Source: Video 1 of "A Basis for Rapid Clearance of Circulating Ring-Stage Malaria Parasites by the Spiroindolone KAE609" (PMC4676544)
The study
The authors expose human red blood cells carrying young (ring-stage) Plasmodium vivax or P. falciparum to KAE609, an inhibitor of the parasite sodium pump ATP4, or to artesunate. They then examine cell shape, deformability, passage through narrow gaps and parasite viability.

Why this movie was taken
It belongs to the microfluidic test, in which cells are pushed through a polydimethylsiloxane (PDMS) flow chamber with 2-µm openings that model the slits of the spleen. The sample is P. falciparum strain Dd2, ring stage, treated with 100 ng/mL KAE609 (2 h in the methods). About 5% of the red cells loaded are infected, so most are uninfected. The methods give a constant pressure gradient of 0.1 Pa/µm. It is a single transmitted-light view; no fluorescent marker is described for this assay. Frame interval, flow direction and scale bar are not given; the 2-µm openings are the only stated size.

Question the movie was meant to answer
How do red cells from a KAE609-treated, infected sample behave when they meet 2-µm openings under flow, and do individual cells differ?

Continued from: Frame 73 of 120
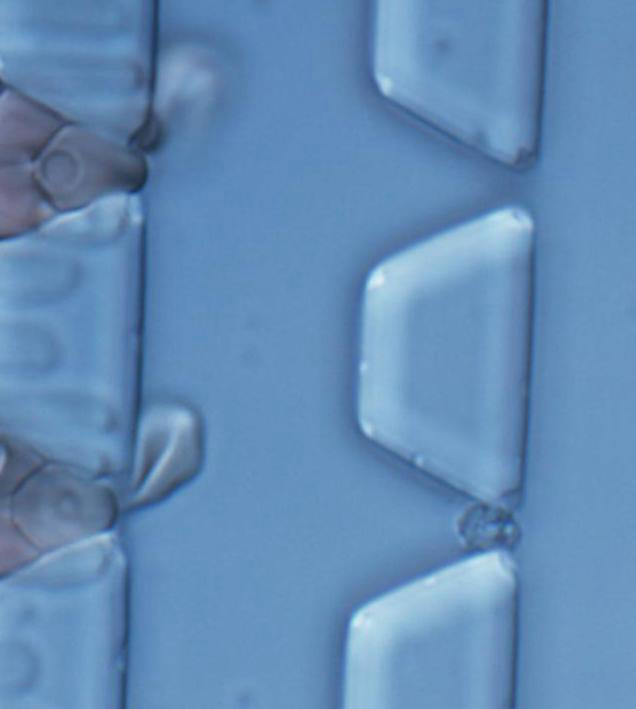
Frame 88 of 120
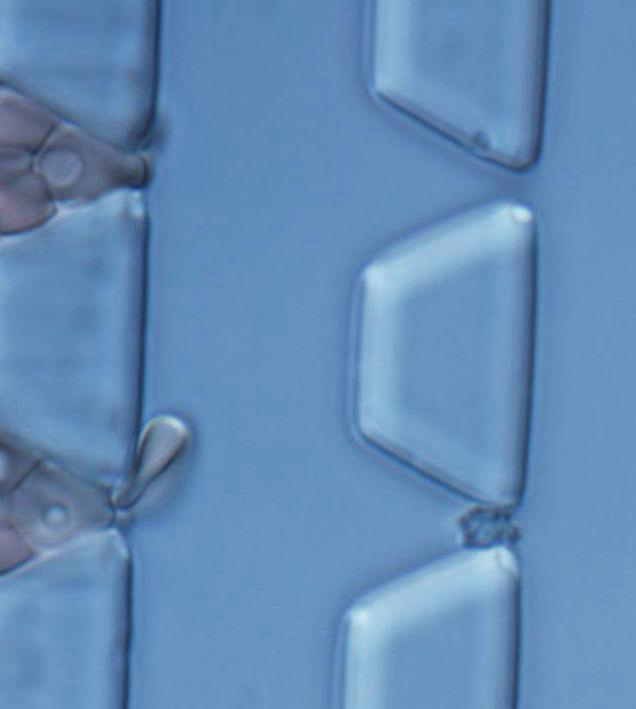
The upper exit loses its last dangling cell, which then gets past the second row, while both slit plugs stay lodged: quiet holding, then a quick release. Two cells first show beyond the second row, by an unseen route. The thin cell swings from beside the upper pillar round to the mouth of the slit and hovers there, out of focus and so at a different depth. It then turns to show a rounded outline with a small dark centre, probably a disc seen face-on, and sits further from the slit. One step later a blurred cell, probably the same one, lies just beyond the upper second-row opening. It probably slipped its tether and kept enough spare membrane to pass. A dark stub stays at the pillar corner, perhaps a tail remnant, debris or part of another cell.

As that cell turns, the pale flattened cells over the pillar blur and seem to edge toward the chamber while the pillar edges stay equally sharp, so a brief pressure change may have acted on both. Their later fading coincides with refocusing, as do the altered small round profiles in both plugged cells.

The lower tethered cell narrows from a creased sheet to a slim club, probably by folding or turning edge-on, and remains held.

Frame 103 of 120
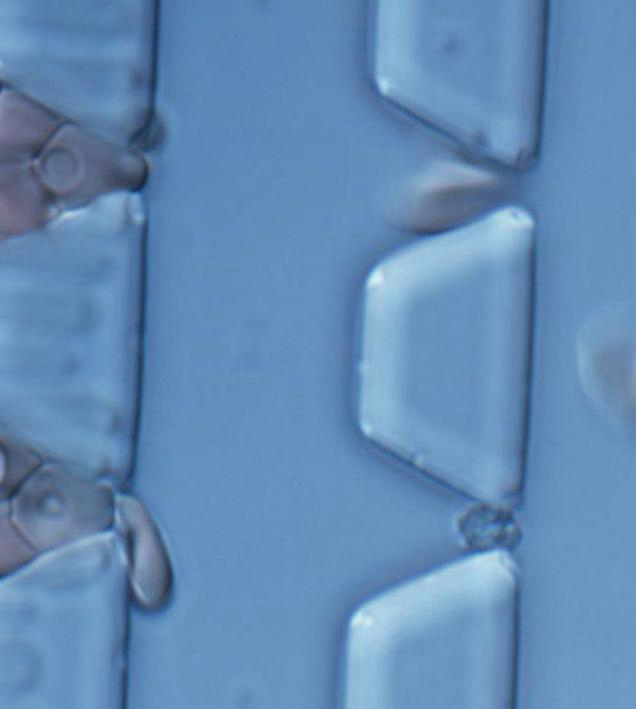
The first row keeps its hold while new cells cross the second row, so retention and transit still coexist. Both slit plugs stay lodged, with no clear advance. The lower tethered cell remains a slim club, first lying close to the pillar, then tilting further out into the chamber. Only at the end does it flip down, bending beside its attachment, so long retention has not cost it its flexibility.

That flip coincides with a blurred cell in the upper second-row opening and another beyond the row. The pairing repeats the earlier pattern and supports flow being redirected when a cell partly blocks that opening, though a passing cell could also have pushed the tether. Neither arrival can be traced to the visible plugs; they probably came from another opening or over a pillar.

The dark stub at the upper exit stays fixed through the change, making a freely swinging cell unlikely; a trapped tail remnant or debris remains possible. None of these contrasts identifies infection.

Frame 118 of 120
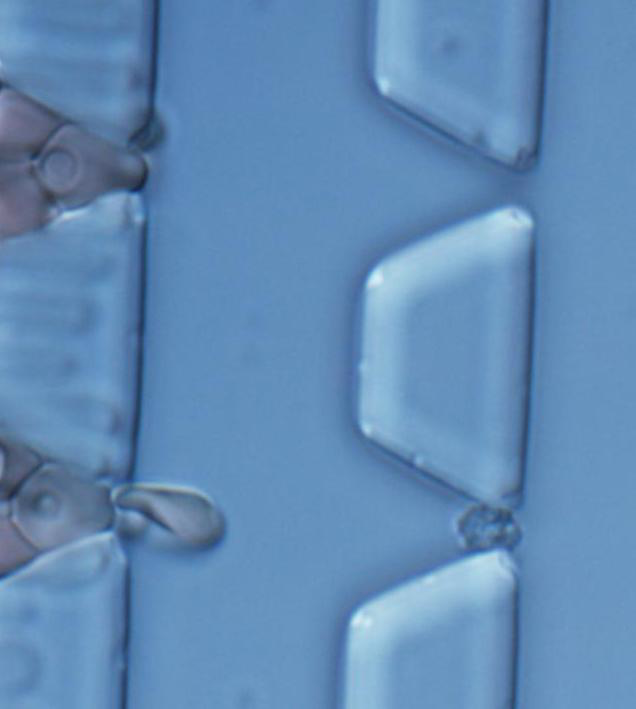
The lower tethered cell swings back out into the stream without letting go, this time gradually rather than in a flip. From hanging beside the pillar, its body rises through intermediate angles, then turns further near the end to point almost straight downstream. Its outline broadens, a crease runs from the attachment along its inner edge, and a faint lobe appears beneath it. This is probably a folded cell opening or rolling as drag shifts, which supports folding over true thinning for the earlier club shape; the cell remains pliable, with spare membrane.

The cells at and beyond the second row are gone at the start. A little later a smeared group of cells rushes across the chamber just before the upper second-row opening and is gone by the next frame; only after that does the steady swing begin. The passage may have helped change the flow, but no cell is in view during the rest of the turn, so out-of-view clogs or slow slippage at the tail may contribute.

Both slit plugs and the dark stub stay put. Cells from one sample thus differ strongly in retention, but whether KAE609, infection, adhesion or local flow holds these particular cells remains unresolved.

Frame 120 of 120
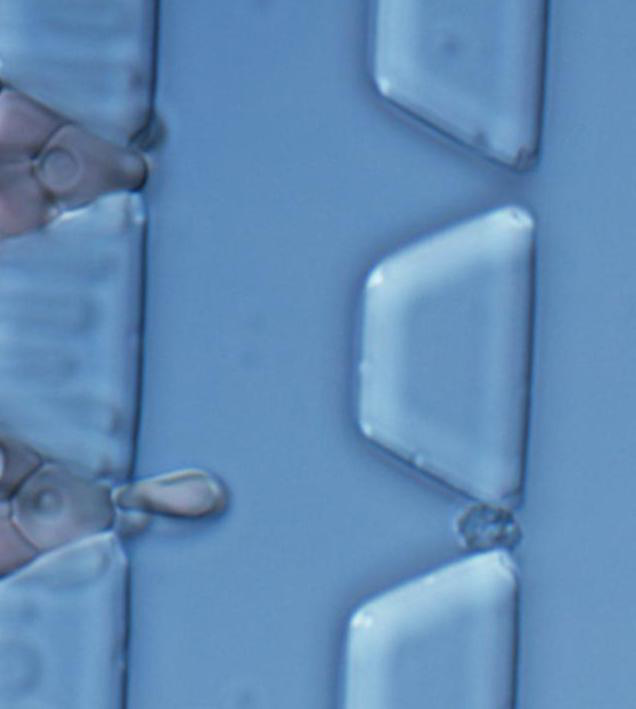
The lower tethered cell completes its gradual swing, rising past the straight-downstream direction to tilt slightly the other way, still attached as the movie ends. Most of the turn comes in the first step. Its deep inner crease becomes a smoother edge and the body narrows again into a club, so the cell probably rolls or refolds about its narrow neck; this needs little force if membrane is to spare. No cell crosses the second row meanwhile, so passing traffic in view cannot drive the swing.

A small rounded knob stays at the slit while the body lifts away. If this is the lobe I took for the tethered cell unfolding, it is more likely the plugged cell's leading tip, although a fixed part of the tethered cell remains possible.

Both plugged cells stay lodged to the end. Individual cells therefore differed: some folded through, one bent freely yet stayed tethered, and others stalled in the slits. Without infection labels or an untreated control, this view cannot assign that retention to KAE609.

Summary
A red cell crosses a splenic-type slit by folding, using membrane in excess of its volume and a spectrin skeleton that recovers its shape. Swelling or stiffening would reduce that ability. Times are frame numbers, as no interval is given.

Two first-row slits are already plugged in frame 1 and stay plugged to frame 120, while other cells move. A teardrop cell lets go between frames 3 and 4. The upper exit holds cells quietly, then releases them in bursts around frames 20–21, 45–46 and 70. The clumps soon separate, so their cells were probably held together mechanically, and several show central hollows or folds, signs of spare membrane. By frame 50 one cell crosses over a second-row pillar beside debris and recovers a disc shape; by frame 66 another has squeezed past the debris. The upper exit's last dangling cell breaks away and has probably passed the second row by frame 87. At the lower exit a tethered cell, probably the same one throughout, swings, creases and refolds to the end. Retention therefore varies with route, neighbours and local flow, and perhaps with each cell's deformability.

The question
The movie answers partly. It clearly shows that individual cells differ: the upper plugged cell with the small round profile stays lodged throughout (frames 1, 11, 40, 73, 120), while others fold through or go around (frames 22, 50, 66, 72). It also shows that a pliable cell can be retained (frames 11, 73, 120). In other work normal red cells easily cross 2-µm slits, and micropipette tests found ring-infected cells exposed to KAE609 spherical and rigid (both reviewed in PMC6990122). Lasting plugs are compatible with that, but do not show it here. Infection status is unknown, about 95% of loaded cells are uninfected, and there is no untreated comparison. Plugs, debris and flow over the pillars also affect transit, so retention cannot be assigned to KAE609, to infection or to swelling.

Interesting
First, the small round profile in the upper plugged cell, just over a third as wide as a free disc, moves from near the leading tip to the rear as the first clump is released (frames 19 to 24), a shift of roughly half the cell's length. Focus alone is unlikely to explain this. The lower plugged cell shows a smaller one from about frame 19, but its visibility follows focus. Either could be a parasite, perhaps swollen by sodium entry, or a vacuole or dimple. Confidence in its identity is low. A DNA stain with z-stacks, with and without drug, would test it.

Second, the lower tethered cell bends repeatedly yet stays held. Its tail may be gripped in the slit, pinned by the plug or adherent; I am fairly sure that stiffness of the whole cell is not the cause. Membrane labelling, brief flow reversal and albumin-coated PDMS could separate these.

Third, cells appear to flatten through a shallow gap over the pillars (clearest in frames 47 to 50). When focus shifts (frames 17 and 38) these pale cells sharpen as the pillar rims blur, so they lie at another depth. This would let cells pass as thin sheets, a different mechanical test from slit passage. I am fairly confident. Confocal imaging with dye-filled channels and labelled cells would confirm the gap and the share of traffic using it.

